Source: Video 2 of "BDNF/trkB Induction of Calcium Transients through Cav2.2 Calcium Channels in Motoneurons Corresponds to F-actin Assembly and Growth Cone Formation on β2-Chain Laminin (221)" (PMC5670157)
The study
The authors culture spinal motoneurons from E13 mouse embryos on laminin-221/211, a matrix containing a synapse-specific laminin, and ask how the neurotrophic factor BDNF and its receptor trkB relate to calcium signals, actin and growth cone formation.

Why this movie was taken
It belongs to a pair following actin in the same axonal growth cone before and after a BDNF pulse (10 ng/ml). The file has no descriptive caption; from the file order it is probably the recording after BDNF, but this is not certain. The motoneuron carries a lentiviral actin-GFP construct, which incorporates into actin-containing structures (grey, brighter where there is more actin-GFP). Cells were 5 or 6 days in vitro and had been kept without BDNF, with CNTF only, for 16 to 24 h beforehand. Single panel, fluorescence microscopy, 60x objective, one frame every 15 s for about 20 min; the printed clock appears to be hours:minutes. No scale bar is shown.

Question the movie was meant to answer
How do the growth cone and its filopodia move and change shape over time in this condition?

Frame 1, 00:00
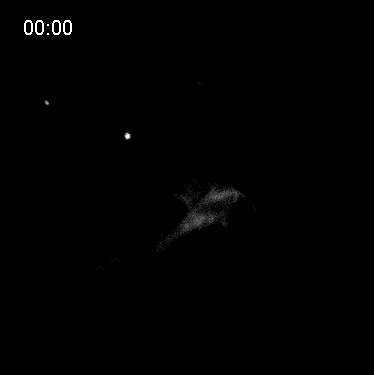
The motoneuron ends its axon in a growth cone, the motile tip that explores the matrix and, on a synapse-specific laminin, may begin to behave like a presynaptic terminal. In growth cones generally, actin filaments assemble at the leading edge, bundled in filopodia and meshed in lamellipodial veils, while myosin II and retrograde flow draw them back toward the microtubule-rich centre. Protrusion wins where assembly outpaces that flow, and where adhesions to laminin hold the filaments so that flow pushes the membrane outward. BDNF acting through trkB can shift this balance; in hippocampal axons it promotes filopodia by releasing the capping protein Eps8 from actin (PMC2696597). The companion recording shows this same axon earlier, before and while the cone moved up to its present place, so this is the second of the pair. That supports, but does not prove, that it was taken after the BDNF pulse.

At the start, the growth cone is already spread: the faint axon shaft widens into a broad, irregular tip several times its width. Actin-GFP is concentrated in two zones, one where the axon opens into the cone and one along the distal lobe, with weaker signal between them. Short pointed projections leave the flanks and a faint process extends beyond the distal lobe, probably filopodia or small veils. Because detection is at its lowest here, thin veil, fine filopodia and much of the axon are probably present but hidden, and the brighter zones could partly reflect thicker cytoplasm.

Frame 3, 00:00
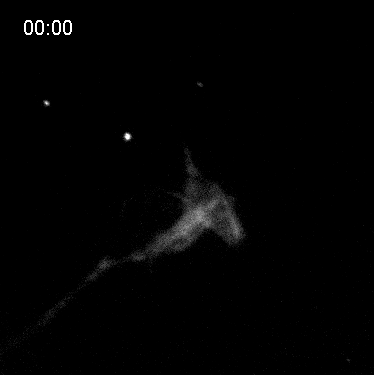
Within about half a minute, the growth cone reorganises its periphery without its axon advancing. The process beyond the distal lobe first becomes a distinct narrow arm. It then broadens into a blunt lobe angled back beside the cone, with actin-GFP concentrated along its outer edge, and its tip ends up slightly closer to the cone. Probably a veil filled in along the arm through branched, Arp2/3-type assembly while its tip was drawn back, although the whole arm could also have swung or folded.

Meanwhile the pointed projection on the axon-facing flank disappears, by retraction or absorption into the veil. On the opposite flank a tapered process becomes continuous with the cone. The two actin-rich zones of the first frame now form one band along the cone's axis, probably the thicker central domain. Because debris and the distant axon also brighten, some of this gain is detection, so a rise in total actin cannot be inferred.

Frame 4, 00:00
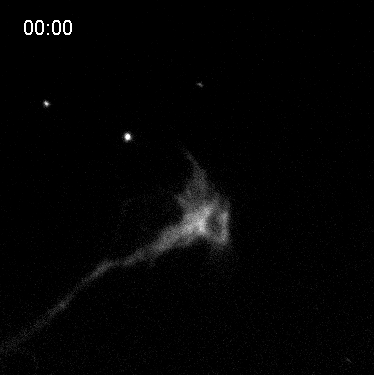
The growth cone now draws in its distal side while keeping its opposite flank spread, so protrusion and retraction run at once in different sectors. The blunt lobe shortens toward the cone body and its actin-rich outer edge swings inward, leaving a dimmer pocket between this rim and the axial band. The rim is probably an actin bundle or a folded, ruffling edge pulled back by retrograde flow and myosin II; the pocket could be thin veil or an actin-poor, organelle-filled region. A faint skirt beyond the lobe tip may be new thin veil, or veil only now detectable.

On the opposite flank, the tapered process leans toward the axon and its base fills into a triangular veil, which seems to absorb the fine side projection. The cone's axon-side portion slims and loses its side bulge, perhaps as early consolidation into shaft. The neck looks more continuous, but the background also rises, so actin delivery cannot be inferred.

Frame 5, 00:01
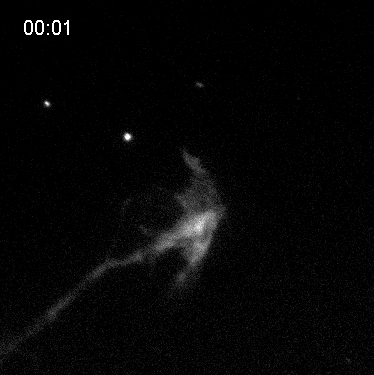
The growth cone now re-extends the lobe it had been drawing in, so that withdrawal was a brief reversal rather than a collapse. The dim pocket is gone, and its actin-rich rim has been replaced by a tapered arm swept back toward the axon, reaching well beyond the former lobe tip. Probably the rim folded against the cone body while assembly drove the arm outward, perhaps through the faint skirt seen earlier, which makes that skirt more likely to have been real veil.

On the opposite flank, the fine tip thickens into a blunt, actin-richer end without clearly advancing, and the veil behind it fills out toward the leading side. This suggests branched assembly broadening a narrow process. The two flanks and a short distal point give the cone an arrowhead shape, with actin-GFP still strongest along the axis. The axon and its neck stay in place: actin is remodelling the cone's sides without carrying it forward. The faint arcs beside the axon, near detection here, lie where this same cone stood early in the companion recording and left a thin strand and film as it moved on. They are therefore probably an old trace of the cone rather than new veil.

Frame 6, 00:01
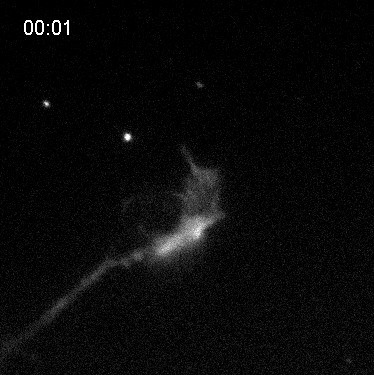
The growth cone now becomes one-sided, losing the swept-back arm it had just re-extended while spreading its other flank. Within 15 s the arm is gone as a separate structure, and at the same time the axial band widens and gains actin-GFP toward the axon. The arm probably lost adhesion and was drawn or folded against the cone body by myosin II and retrograde flow. The diffuse halo left on that side could be lifted, out-of-focus veil.

On the remaining flank, the blunt process seen before gives way to a broad, dim veil that fills in behind it, squaring off its leading corner. The process itself thins to a filopodium-like spike whose tip holds or slightly advances, as if bundled filaments persist while the mesh around them is redistributed.

The axon-side portion has broadened again, so the earlier suggestion of consolidation into shaft looks wrong. The faint arcs beside the axon persist in place, as expected of membrane left on the laminin.

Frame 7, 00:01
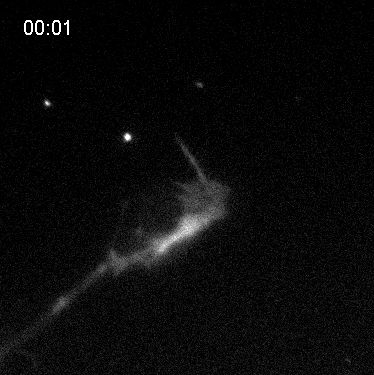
The growth cone now extends a true filopodium while drawing in the veil around it, so bundled and branched actin are behaving differently in the same sector. Within 15 s, the spike roughly doubles its exposed length. Its tip advances, so assembly is outpacing retrograde flow there, but the veil edge also falls back toward the axial band by a similar distance, so about half of the gain is uncovered shaft. Probably formin- or Ena/VASP-type elongation drives the tip while myosin II and flow withdraw the mesh. The distal margin instead pushes forward, filling the notch between the corner and the distal point.

The axial band narrows and straightens, and the halo on the lost flank shrinks, as expected if that membrane is being drawn into the cone body.

Behind the cone, the axon's neck spreads into a small patch with short pointed projections, and actin-GFP brightens farther down the shaft. These could be local actin patches beginning lateral protrusions, or actin moving along the axon; one interval cannot separate them.

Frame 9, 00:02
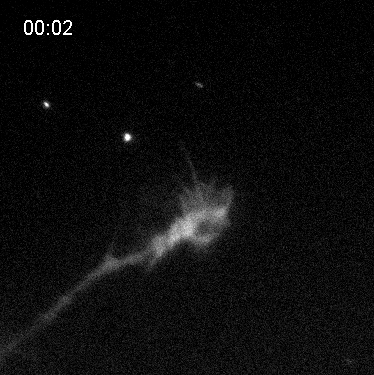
The growth cone now re-spreads the flank it had lost while its long filopodium weakens, so one-sidedness lasted only about half a minute. A small bulge on that flank grows into a rounded lobe, and the axial band loses its single dense core and forks around a dim pocket, leaving actin-rich borders on both sides. Probably new branched assembly pushed the lobe out, partly using actin released from the band; the pocket could be thin veil, an organelle-filled area or a gap enclosed by a looping edge.

On the other flank, the filopodium dims, its tip draws back slightly and its base shifts toward the axon, as if retrograde flow now matches or exceeds tip assembly, though tilting out of focus would also dim it. The nearby veil edge breaks into short, rib-like points.

The neck patch swells, then narrows to a wedge at the root of the faint strand beside the axon, so the fine filament it bears is probably that older strand rather than a new protrusion. The shaft patch first brightens further, then fades after creeping only slightly toward the cone, favouring local actin assembly and disassembly over transport.

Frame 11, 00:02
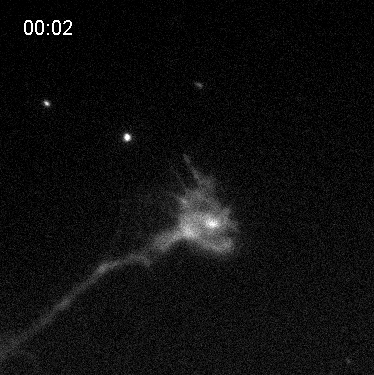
The growth cone now closes the actin-rich loop in its body into one dense focus while both flanks keep reshaping. The forked borders first round up around the dim pocket; within the next frame the pocket is lost and actin-GFP peaks beside its former site. Probably myosin II contracted the loop, or a ruffle folded over and stacked its filaments; a closing circular ruffle is also possible. The re-spread lobe persists as a blunt finger pointing distally, separated from the focus by a cleft, so its protrusion has outlasted the loop.

On the other flank, the filopodium's tip retracts while veil advances along its base, so its exposed shaft shortens from both ends. Its shaft is distinct again, suggesting tilt or focus contributed to the earlier dimming. Finer filopodia appear beside it.

Behind the cone, the neck wedge flattens and the strand beside it dims without being lost, so only the local actin gain was transient. The cone's axon-side portion slims again.

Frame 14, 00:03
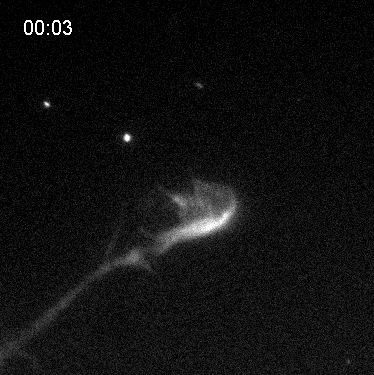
The growth cone becomes one-sided again, this time gathering actin into a continuous arc along the flank it gives up. The finger-like lobe collapses first, within about 15 s, leaving a short-lived diffuse halo while the dense focus stretches into a streak. The streak then thickens and curves around the distal margin. Probably the lobe detached, lifted and folded onto the cone body, with myosin II aligning its filaments into an arc-like bundle; overlapping membrane would also raise actin-GFP there.

The opposite flank rounds into a broad, thin veil. Its long filopodium shortens and vanishes as the veil's outer edge pulls in, and a new actin-rich spike with a fine tip appears on the axon-facing side, so protrusion has changed site rather than stopped.

Behind the cone, actin gathers at a neck spot closer to the cone than the earlier wedge, with a pointed process on the opposite flank, so the neck has more than one site that can protrude. The old strand beside the shaft roughly doubles its actin-GFP in place, as though filaments can refill it; being in place, it is not a new lateral filament. The link to the cone thins, yet the axon does not advance.

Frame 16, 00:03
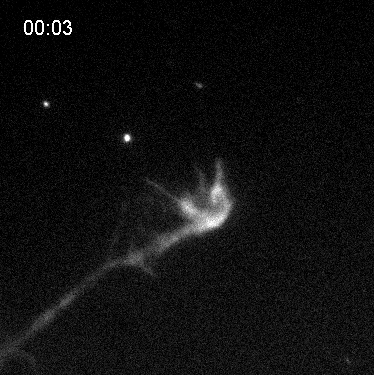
The growth cone now converts its broad veil into separate actin-rich arms tipped by filopodia, switching from a sheet to a claw-like form in about 30 s. The arc first lengthens around the distal margin while the axon-facing spike gains a thick actin-rich root joined to the cone body. The veil between them then mostly withdraws, and the arc's end thickens and curls inward, giving rise to a long new filopodium with a fainter one beside it. Both reach beyond the former veil edge, so they elongated rather than simply being uncovered. The axon-facing filopodium also advances.

Probably veil filaments were gathered into converging bundles as myosin II and retrograde flow drew in the mesh, while formin- or Ena/VASP-type assembly extended the tips. Folding could also produce the thick roots.

The axial band dims toward the axon, consistent with actin redistributing to these arms. The neck keeps its side process, now slimmer, and its link to the cone is restored, so the earlier thinning was transient.

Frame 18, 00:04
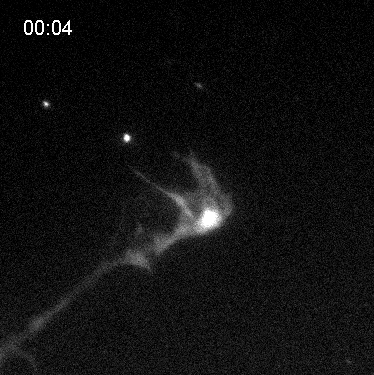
The growth cone now gathers actin into one compact focus where its arms converge, while the periphery thins and keeps extending. The focus starts as a small spot on the curved band, then enlarges and intensifies within about 15 s as the arms' thick roots dim. Debris brightness barely changes, so the local gain in actin-GFP is probably real. Inward flow and myosin II contraction could have delivered the root filaments here; new assembly or membrane piling up in height would look similar.

The curled distal arm opens into a broader, dimmer veil with a frayed tip leaning toward the axon side, so the bundled claw is partly returning to a sheet. The axon-facing filopodium advances as its root slims, suggesting that tip assembly does not depend on a thick root. Thin veil spreads between these arms.

Behind the cone, the neck's side process fills into a wedge, and a faint point appears on the opposite side, near the earlier arcs. The axon still does not advance.

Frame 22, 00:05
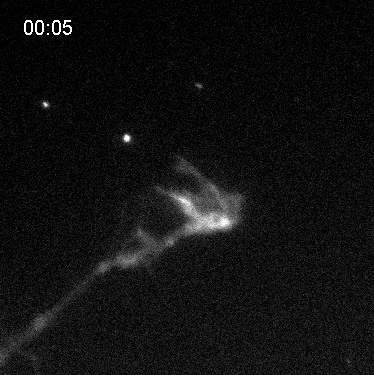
The growth cone now disperses its compact actin focus while rebuilding the claw, so the focus was a temporary store or fold lasting about a minute. It fluctuates in size, then within the last 15 to 30 s flattens into a band along the cone's base with a small peak at its distal end. Severing by cofilin, relaxed myosin II tension or simple unfolding of piled membrane could each explain this.

The axon-facing arm regains a thick, actin-rich root as its filopodium shortens from the tip, again opposing root thickness and reach. Probably retrograde flow draws bundle filaments into the root, with actin from the focus perhaps contributing. The veil between the arms first fills and rounds, then pulls back from the axon-facing side; the distal arm narrows and a thin veil pushes out at the leading corner.

Behind the cone, the neck's wedge thins to a filopodium and is lost, while the faint point opposite becomes a clear side process. The neck is switching sides, and the axon still does not advance.

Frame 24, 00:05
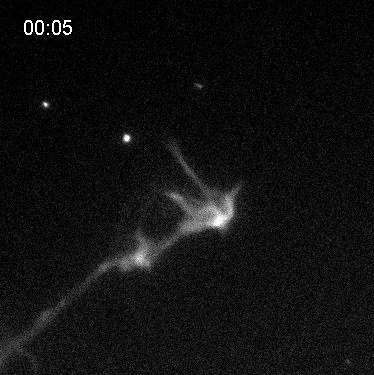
The growth cone now shifts protrusion to its distal side, turning veil into filopodia there while the axon-facing arm weakens. In about 30 s the distal arm's frayed tip narrows into a straight filopodium that swings outward and lengthens, and the thin veil at the leading corner gathers into an actin-rich curved rib ending in a new spike. Probably mesh filaments converge into bundles whose tips keep assembling; folding of the veil edge could also make the rib. A compact focus re-forms where this rib meets the cone base.

The axon-facing arm shortens as its root dims, so the inverse link between root thickness and reach suggested earlier does not hold.

Behind the cone, the neck gains about half again as much actin-GFP within 30 s, first forming short points on the opposite flank and then a focus at the base of its persisting side process. The cone's total falls by roughly an eighth at the same time while debris stays steady. The gain is therefore real, and actin moving back from the cone could feed it, although no patch is seen travelling and local assembly would only redistribute what is there. The neck now protrudes on both sides, so it was not simply switching sides.

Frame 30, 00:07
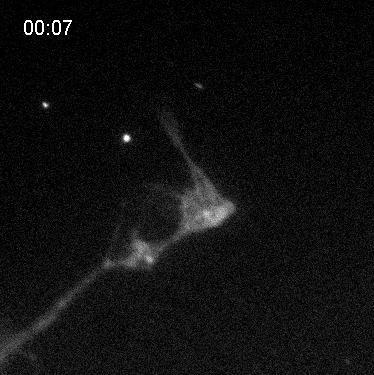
The growth cone now gathers separate filopodia into one large tapered arm, so protrusions that formed independently may end up sharing a bundle. Over the first minute, the actin-rich rib loosens into veil and new spikes form at the leading corner and distal point. The dim long filopodium draws back, then re-extends past its earlier reach within about 15 s, with a frayed tip. The distal spike then swings forward and is absorbed as the neighbouring spike broadens at its base. Within the last 15 s, that spike and the long filopodium appear to join into one arm. Its tip lies close to where the filopodium's tip already was, so the joining adds width at the base rather than reach. Lateral drift of filopodia with zippering by crosslinkers such as fascin could do this, although retraction of one of them or veil folding around the other is also possible.

The axon-facing arm sends out a faint filament, then loses its thick root into a smooth-edged veil, while the compact focus spreads into a broad band along the cone's base.

Behind the cone, the neck's focus disperses and re-forms as smaller spots, suggesting local turnover. The cone's base and neck barely move, so the longer arm has not yet become axon advance.

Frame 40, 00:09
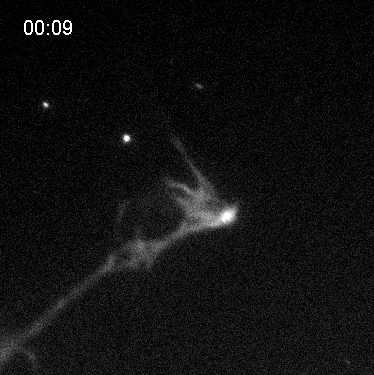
The growth cone now stretches its long arm into a very long filopodium, then abruptly draws it in and collapses its distal veil. The arm's broad root first thins to a stalk carrying an actin-rich swelling, while a separate corner point reappears. The broad root was therefore probably transient veil; the single stalk left where two protrusions had stood still fits their having joined.

Over about a minute and a half, the swelling lengthens into a streak and moves most of the way back to the cone, while late in that time the faint tip advances until the stalk is well over half as long again within about 45 s. This suggests tip assembly alongside retrograde transport of an actin patch or fold, rather than delivery to the tip. A bend travelling inward is also possible: in rat hippocampal growth cones, waves of bending run down the base of searching filopodia (PMC9068697). The filopodium then loses more than half its visible length within one 15 s step, perhaps partly out of focus, and is still short and tilted at the end. Over the last 45 s, actin-GFP builds into an intense focus at the distal point as the rounded veil collapses, while debris stays steady, probably by contraction or folding.

A curved axon-facing arm appears as the neck's spots spread into a dimmer mesh. The axon still does not advance.

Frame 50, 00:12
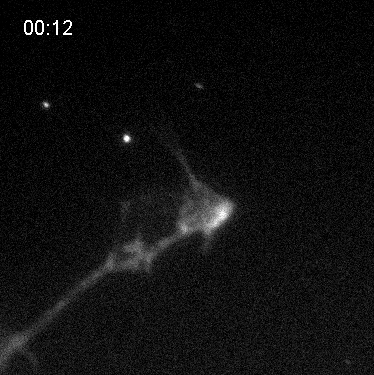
The growth cone now spreads its compact actin focus into a crescent along the distal margin while the veil fills in behind it, turning the claw into a broad triangular sheet. Unlike the earlier focus, this actin-rich zone lasts more than two minutes, changing shape rather than dispersing. Probably contractile arcs or a thick, ruffled edge hold it there. The margin shifts sideways without advancing, so concentrated actin is not producing forward growth.

The two filopodia alternate: the long one re-extends, bends near its tip, then shortens as the axon-facing one elongates. By the end a single long filopodium remains; one may have retracted, or the two may have merged. Late in the interval, the opposite flank sprouts a short new projection and a small actin spot forms at the cone base.

The neck extends and loses a filopodium within about a minute. The faint film between neck and cone stays bounded by the old strand, as expected of membrane left behind when the cone moved past rather than of new veil. An actin-GFP spot forms at the strand's free end and lasts about two minutes, so this remnant can still gather actin, perhaps at an adhesion.

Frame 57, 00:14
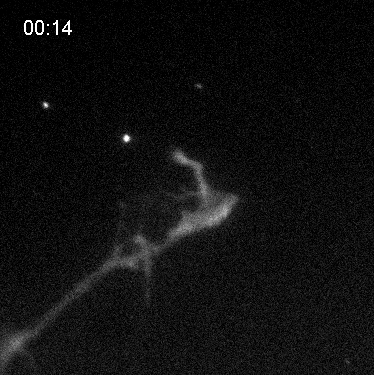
The growth cone now draws its triangular veil back onto the crescent, while its long filopodium buckles instead of simply retracting. The filopodium's blurred outer half first sharpens and curves as its tip draws closer. A sharp elbow then forms, with a thicker, actin-richer end beyond it. Probably retrograde flow and myosin II shortened the shaft against a tip that was held or resisted, although an unattached filopodium could also bend while settling into focus, which would exaggerate its gain in actin-GFP.

The crescent loses its intense peak and spreads into a band continuous with the cone base, absorbing the base spot; the new opposite-flank projection vanishes within about 15 s. As veil recedes, a fine filament appears beside the arm's root, perhaps a retraction fibre or the thin film's edge.

The neck's actin rounds into a loop, then opens as a long filopodium grows from the opposite flank within about a minute. Strong protrusion has therefore moved behind the cone, still without axon advance.

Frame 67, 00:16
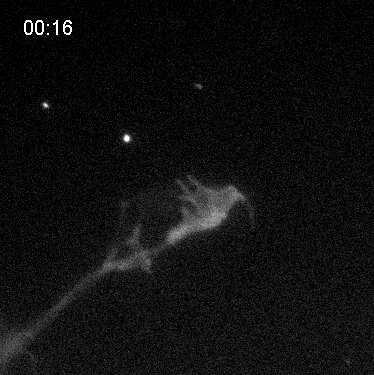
The growth cone now turns its long arm back into a ribbed veil and sends out a new distal filopodium, swapping one long probe for a broad fan. The elbow persists for about 15 s with its thick, actin-rich end, then straightens over the following half minute as that end loses actin-GFP. This suits a transient bend or fold and weakens the earlier idea of a firmly held tip. In rat hippocampal growth cones, similar kinks form where cofilin-rich filaments meet fascin-linked ones (PMC9068697), but neither protein is reported here. Over the next minute and a half the arm shortens while its root widens and finer ribs appear beside it. Probably its bundle is drawn inward as branched assembly fills between the ribs; splaying of the bundle is also possible.

A filopodium then sprouts from the distal point and, within about 45 s, swings outward and hooks back past the opposite flank. The neck's filopodium likewise sweeps toward the axon and curls before retracting to a stub. Such swinging suggests weak tip adhesion; flow at the root, or twist built up in the actin shaft as in other cells' filopodia (PMC8960877), could turn them.

The crescent remains a band, brightening at the axon-side end, while a neck process on the arm's side sharpens. The axon still does not advance.

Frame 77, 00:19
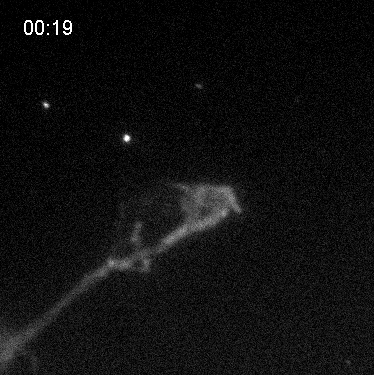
The growth cone now exchanges its ribbed fan for a smoother, rounded veil while actin along its base compacts into a straight cable. Over about two minutes the ribs shorten and fuse into the sheet, whose edge settles below their former tips. Probably retrograde flow draws the bundles in while branched assembly fills the gaps between them. Late in the interval a fine filopodium emerges from the smoothed edge toward the axon side, so protrusion has not stopped.

The hooked distal filopodium withdraws early, leaving a thick, straight spur that persists, perhaps its bundled root. The base band narrows and separates from the spur and veil rim by a dimmer zone. Myosin II could be aligning these filaments, or the overlying veil may have thinned or unfolded; whether this begins consolidation into shaft remains uncertain.

The neck loses its axon-side point, leaving an actin spot nearby. Its arm-side process holds its reach as its root dims, consistent with some adhesion. The axon still does not advance.

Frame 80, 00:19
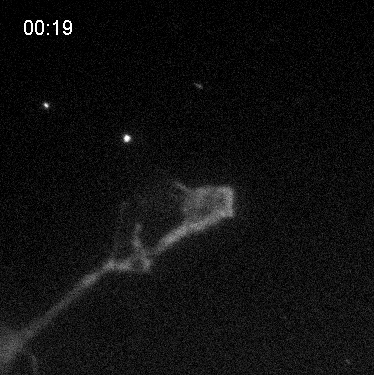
The growth cone now closes its distal margin, folding the stiff spur into a continuous actin-rich rim within about 45 s. The spur swings inward as the base cable reaches slightly farther out; the gap between them disappears, then the last protruding tip is lost. Probably retrograde flow and myosin II draw the spur's bundle against the cable, where crosslinkers could join them, although a tilting veil could bring them into overlap. The cable now borders the veil as part of its frame, which gives no added support for consolidation into shaft.

At the axon-side corner, the fine filopodium becomes more distinct and tilts outward without clearly lengthening. Behind the cone, the neck's arm-side process regains its root and appears continuous with the opposite-flank actin spot, perhaps one bundle crossing the neck or two overlapping ones. Its root dimming was therefore transient.

After nearly 20 min, vigorous remodelling has produced no clear axon advance; this recording alone cannot attribute that to BDNF.

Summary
The motoneuron's growth cone works by balancing assembly and withdrawal: actin assembly pushes out filopodia and veils, while retrograde flow and myosin II probably draw filaments back. Here local protrusion and retraction coexist throughout, without clear axon advance.

In the first minute, side processes fill, fold and re-extend. By 00:01 the cone is one-sided, with a broad veil and a long filopodium. Around 00:02 the opposite flank briefly re-spreads, then collapses before 00:03. At 00:03 the veil resolves into claw-like arms, and actin-GFP concentrates in a compact focus at 00:04, which disperses at 00:05. As the neck then brightens, the cone begins to lose actin-GFP. From 00:07 to 00:09 a very long filopodium extends and partly withdraws as an intense distal focus forms. That focus spreads into a crescent by 00:12 and a band by 00:14, while filopodia bend and swing. By 00:19 the cone is a smooth, framed veil with one short filopodium. The neck protrudes repeatedly throughout. The early gain in signal is largely detection, since debris brightens too, so it does not show rising total actin.

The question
The movie answers the descriptive question clearly at the level of shape. The growth cone changes form within 15 to 60 s, alternating between one-sided veil (00:01), claw (00:03), long filopodium with distal focus (00:09) and framed sheet (00:19). Its filopodia extend, shorten, swing, bend and merge into veil, mostly on one flank, while the cone stays in place.

It answers only partly for the condition. The companion recording shows the same growth cone, and it came first: at its start the cone sits where this movie's neck and strand now lie. That supports the label "after BDNF". In the companion the cone moves forward by more than half its own length and ends broad; here it holds position and is smaller. This is one cell, filmed second after an unknown gap, so light exposure or ordinary pausing could explain the difference as well as BDNF. The missing scale bar prevents absolute speeds, and fine filopodia may escape detection.

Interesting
The cone's total actin-GFP falls by about 40% from 00:05 to the end, two-thirds of it by 00:07, while debris and the axon shaft hold steady and the neck brightens sharply between 00:05 and 00:06. Bleaching alone should have dimmed the shaft too, so actin probably leaves the cone. The fall is clear; where the actin goes is uncertain. Photoactivated actin in the cone would show whether it moves into the neck.

Actin-GFP gathers into compact foci (00:04, 00:09) that later spread into bands. They could be contractile nodes, local assembly or folded membrane. Imaging actin with a membrane marker in three dimensions, then inhibiting myosin II or Arp2/3, would help separate these.

The neck repeatedly sends out side processes (00:04, 00:09, 00:19), and a faint strand and film persist beside it. Both mark ground the cone occupied early in the companion recording, so the strand is probably membrane left on the laminin, and the neck may keep adhesions that seed protrusion. The matching position is clear; the role of adhesion is a guess. A membrane dye, adhesion and microtubule markers, and recording over hours, would test whether a process there becomes a branch.

